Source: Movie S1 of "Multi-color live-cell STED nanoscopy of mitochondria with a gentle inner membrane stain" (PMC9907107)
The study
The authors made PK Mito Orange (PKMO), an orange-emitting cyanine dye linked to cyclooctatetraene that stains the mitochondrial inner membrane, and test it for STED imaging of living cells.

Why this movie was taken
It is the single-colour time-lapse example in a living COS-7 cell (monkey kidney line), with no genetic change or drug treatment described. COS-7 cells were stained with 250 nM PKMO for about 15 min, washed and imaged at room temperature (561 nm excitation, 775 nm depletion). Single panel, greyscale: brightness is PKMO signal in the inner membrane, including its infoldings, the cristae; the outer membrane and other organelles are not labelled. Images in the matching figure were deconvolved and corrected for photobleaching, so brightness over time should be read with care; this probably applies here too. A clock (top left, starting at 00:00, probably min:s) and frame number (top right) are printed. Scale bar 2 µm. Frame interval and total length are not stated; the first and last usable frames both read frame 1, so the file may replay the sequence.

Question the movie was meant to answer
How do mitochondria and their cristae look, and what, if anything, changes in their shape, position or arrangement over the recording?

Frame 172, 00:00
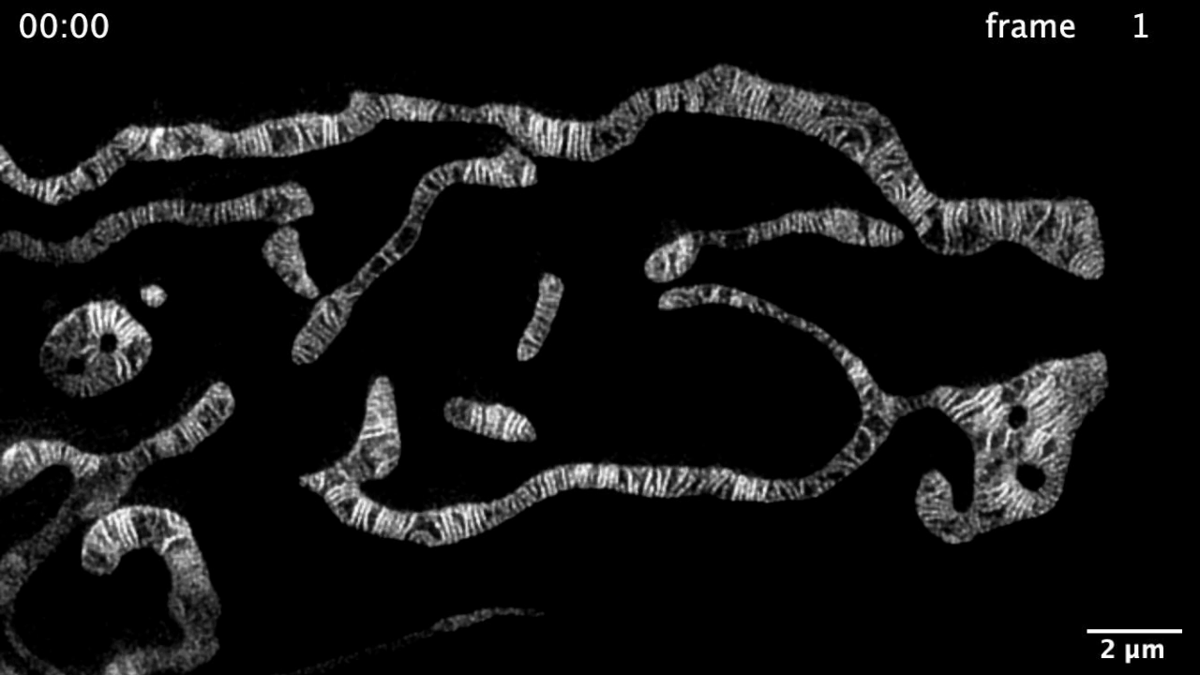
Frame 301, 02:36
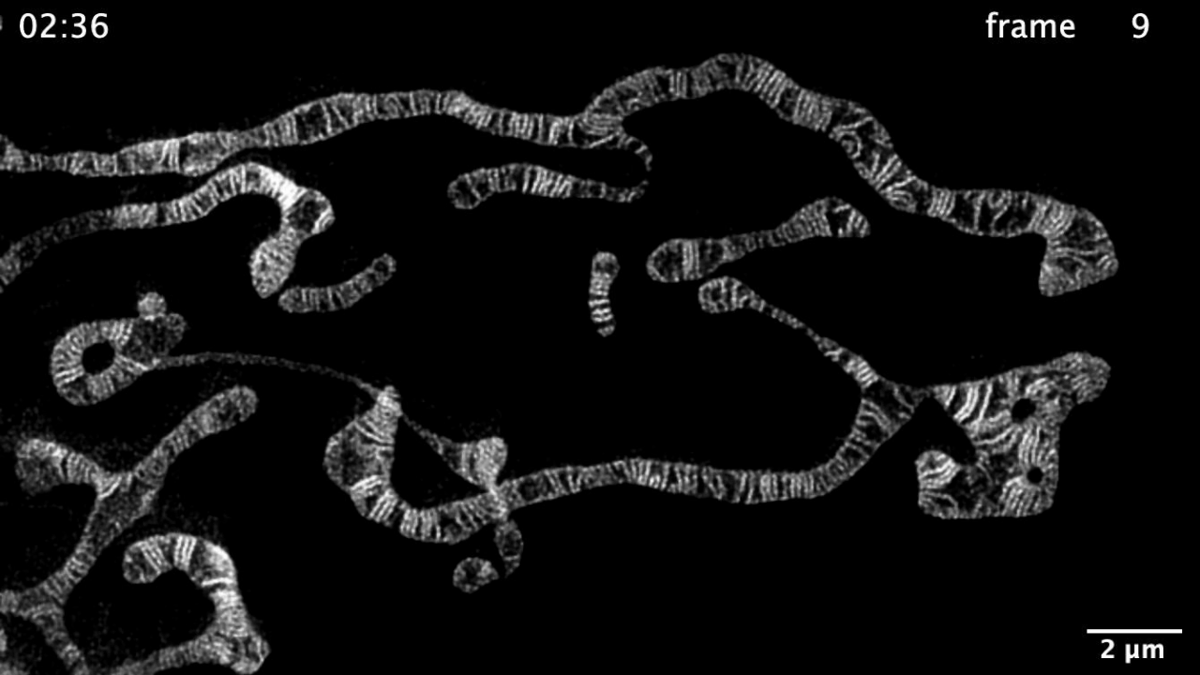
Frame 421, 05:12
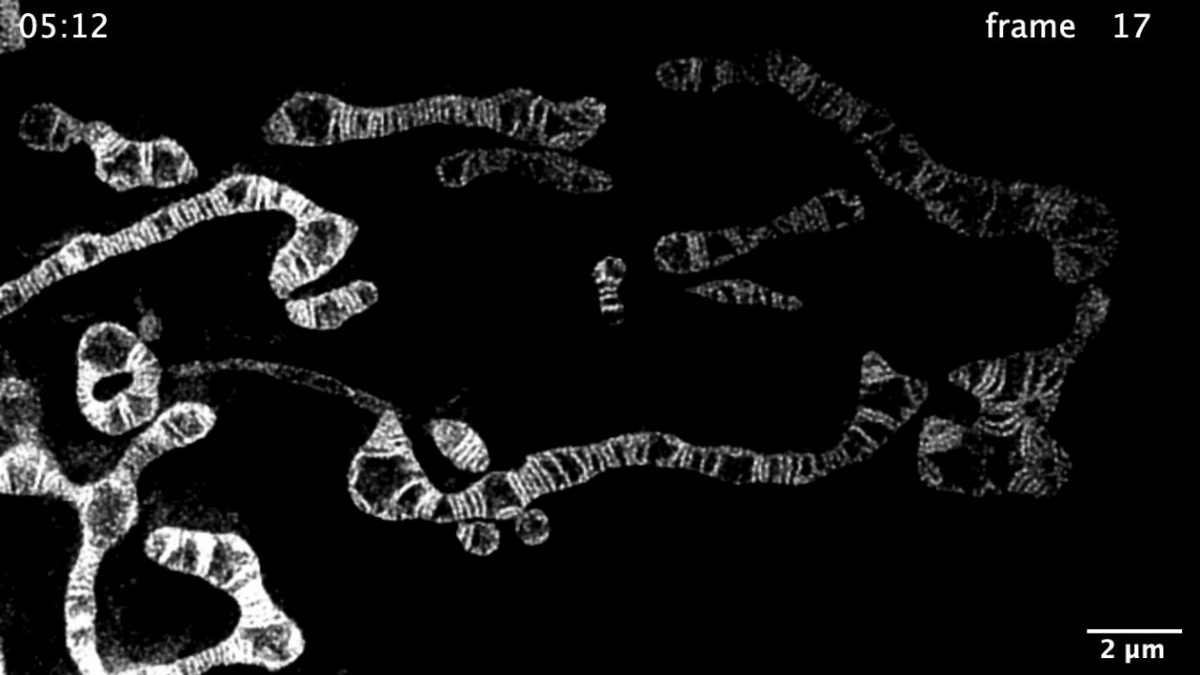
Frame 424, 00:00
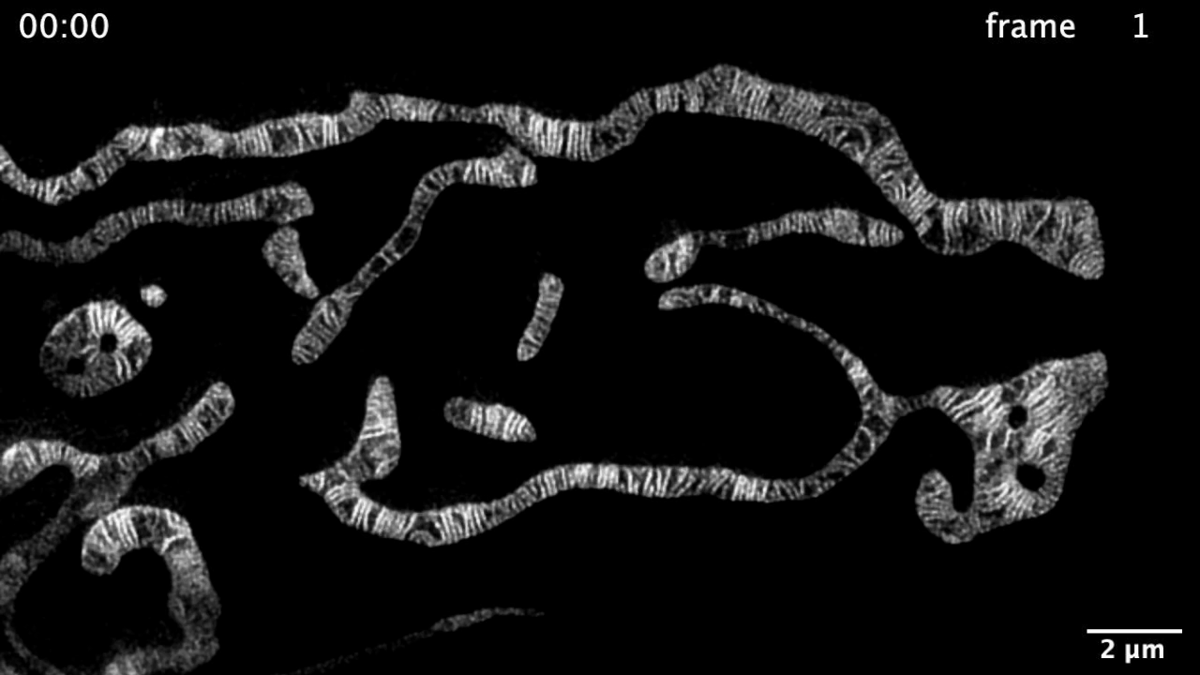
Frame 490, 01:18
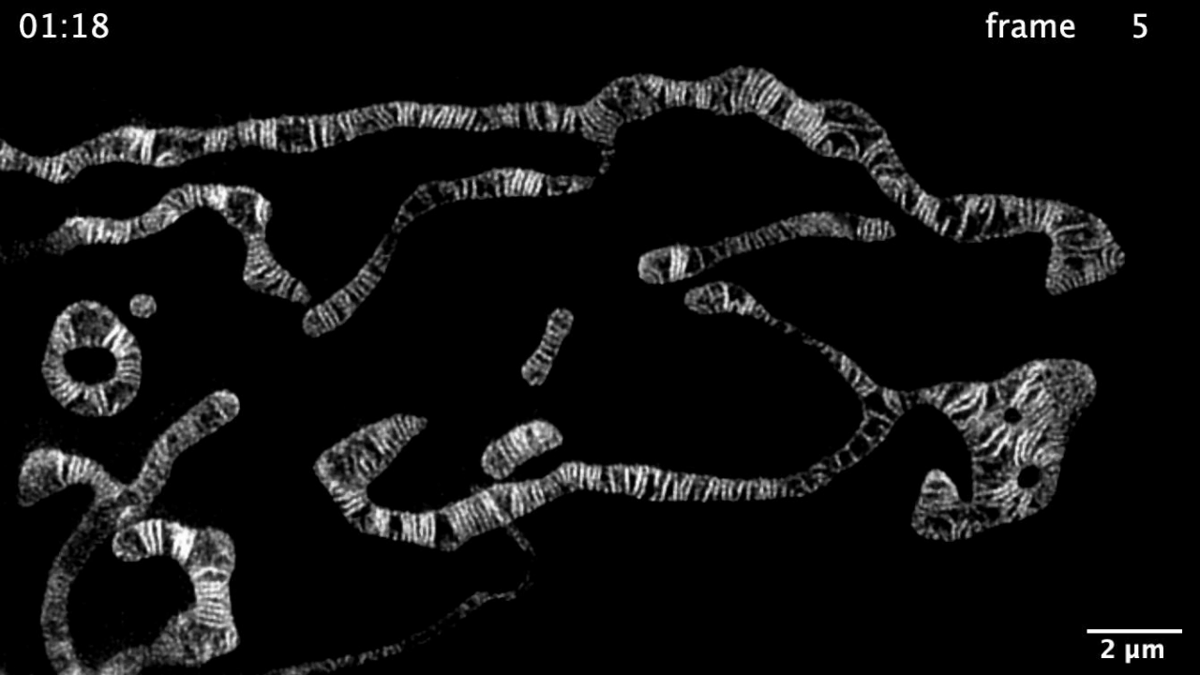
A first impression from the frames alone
A crista-poor tip becomes the fusion site, and its pocket persists as a landmark for over four minutes. The tubule end already has a darker, crista-poor patch at 00:19, when the rod touches it. By 00:39 the rod looks continuous with that end. From 00:58 to 05:12 a rounded crista-poor pocket stays at the bend where the two joined, while crosswise stacks flank it. The notes treat such pockets as general swelling, but this one precedes the join and stays with it. Known: mtDNA nucleoids often occupy crista-free matrix and lie near tips. Inference: a nucleoid-bearing or crista-cleared tip may favour fusion, or the pocket may keep the two crista stacks from mixing.

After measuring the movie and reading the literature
Mitochondrial end joins beside a crista-poor pocket
In one event, a mitochondrial end that already had a patch with few internal folds appears to fuse with a short neighbour and keeps the patch near the join for five minutes, but such patches are common, usually hold mitochondrial DNA, and have already been linked to fusion by a later study.

What could not be tested comes first. This movie labels only the inner membrane, in one plane, and holds one such event. It cannot show whether the pocket contains DNA, whether it helped fusion, or whether it keeps cristae apart.

What is seen: a tubule ends in a region where the inner folds, the cristae, are sparse. A short rod meets that end and the two become one body. The pocket is present in 17 of 17 acquisitions, even before contact, and that end was the darkest of 19 beforehand. The bridge to the rod brightens about fourfold and widens from a blurred contact to over 0.6 um. Fusion is likely, though merger of the inner membranes is inferred.

The geometry differs from the claim. Just before joining, the pocket centre is about 0.6 um from the contact, and a cap of cristae covers the true end. For the next two minutes the seam is a neck beside the pocket, already crossed by fine cristae. A barrier role has little support.

The pocket looks like the usual matrix void. In the paper's mtDNA movie, dark pockets are enriched for DNA (median 2.13 against 0.91), although a first, looser test was weaker. Dark ends become more frequent and deeper during imaging, so mild swelling probably enlarges this one. In Movie S4 a void far from any join persists in 8 of 8 acquisitions viewed.

The wider claim does not hold up in counts. Four other dark ends followed in this movie show no clear join in five minutes, one of them ambiguous because a thin thread crosses it. In the other movies, 1 of 5 apparent joins has a void at the junction: one of three in S3, where an mtDNA-filled void then stays at the branch point, and none of two in S4. A dark end is neither sufficient nor required in these recordings, though numbers are small and scored by eye.

Fig. 2F of the source paper prints this event with an arrow on the rounded end, and does not discuss the pocket. Figs. 5, S10, S15 and S25 add nothing on it. A 2024 STED study reports that mtDNA favours tips and branch points, that fusion happens close to mtDNA, and that loose cristae there may ease remodelling. That is essentially the first reader's hypothesis, with many events. What remains is one clear example of a void carried through a join, just beside the seam.

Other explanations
1. Light-induced swelling or crista loss enlarges the pocket (about 50% as contributor, 15% as whole story). For: 7 and 5 of 19 ends are dark at 00:00 and 00:19, against 10 of 18 at 04:33, some far deeper (0.08-0.16); dark area rises from 8.6% to 12-15%. Against: the pocket exists in the first acquisition.
2. A crista-poor end favours fusion (about 12% from these data). For: darkest of 19 ends before joining (1 event); in S3, 1 of 3 apparent joins has an mtDNA void at the junction from 273 onward, kept for at least 4 acquisitions; PMC11116397. Against: contact was about 0.6 um from the pocket at a crista-bearing cap. Of the other dark S1 ends followed, 4 of 4 (C tip, mid R, rod2 L, sheet top) show no clear join in five minutes; rod2 L is crossed by a thin thread and ambiguous around 02:36. Thin-upper end is linked by a thin bridge already near the start and separates, so it was not scored. S4: 2 of 2 apparent joins (ring closing; round mitochondrion onto tubule) have no dark pocket. S3: 2 of 3 joins have bland or crista-filled contact, with nucleoids further back.
3. Pocket is a barrier keeping two crista stacks apart (about 5%). Against: it is off the seam at first, and cristae fill the neck by 01:18. No mixing marker, untested.
4. Focus or overlap (about 7%). Against: sharp rim and neighbouring cristae, 17 of 17, widening neck, continued linkage. No volume data, so not excluded.

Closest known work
NEAREST: PMC11116397 (opened; 2024), STED of inner membrane plus mtDNA. mtDNA lies near tips and branch points (65.0% and 67.7% within 0.6 um); fusion consistently occurs close to mtDNA; the authors propose that the void with loose cristae lowers the pressure for remodelling at fusion; voids with mtDNA form at branch points and those without disappear. Same: location, association and the hypothesis, over many events. Left as new: only that one void is seen before contact and carried through the join for about 5 min, beside the seam.
PMC6712041 (opened; 2019): HeLa voids between crista groups generally hold nucleoids. Same structure; not fusion.
PMC7382495 (opened; 2020): STED of cristae during fusion; no crista-poor tip in the passages read.
PMC7478960 and PMC10052876 (abstract/opening only): nucleoid transport by tubulation; SLC25A46 puncta at tips and branch points. Related only.

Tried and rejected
Low-threshold mask counted gaps between mitochondria as pockets; replaced. Automatic skeleton ends unreliable; hand-placed ends used. A check lost the visible pocket and ranked the fusing end 11 of 19; discarded for that reason and reported. First mtDNA test was weaker and null in its first frame; repeated with random-site nulls. Heavily smoothed bridge measure barely separated before from after in the first five acquisitions; finer smoothing used. S3 and S4 joins were scored by eye at about 40 s spacing, with focus shifts.

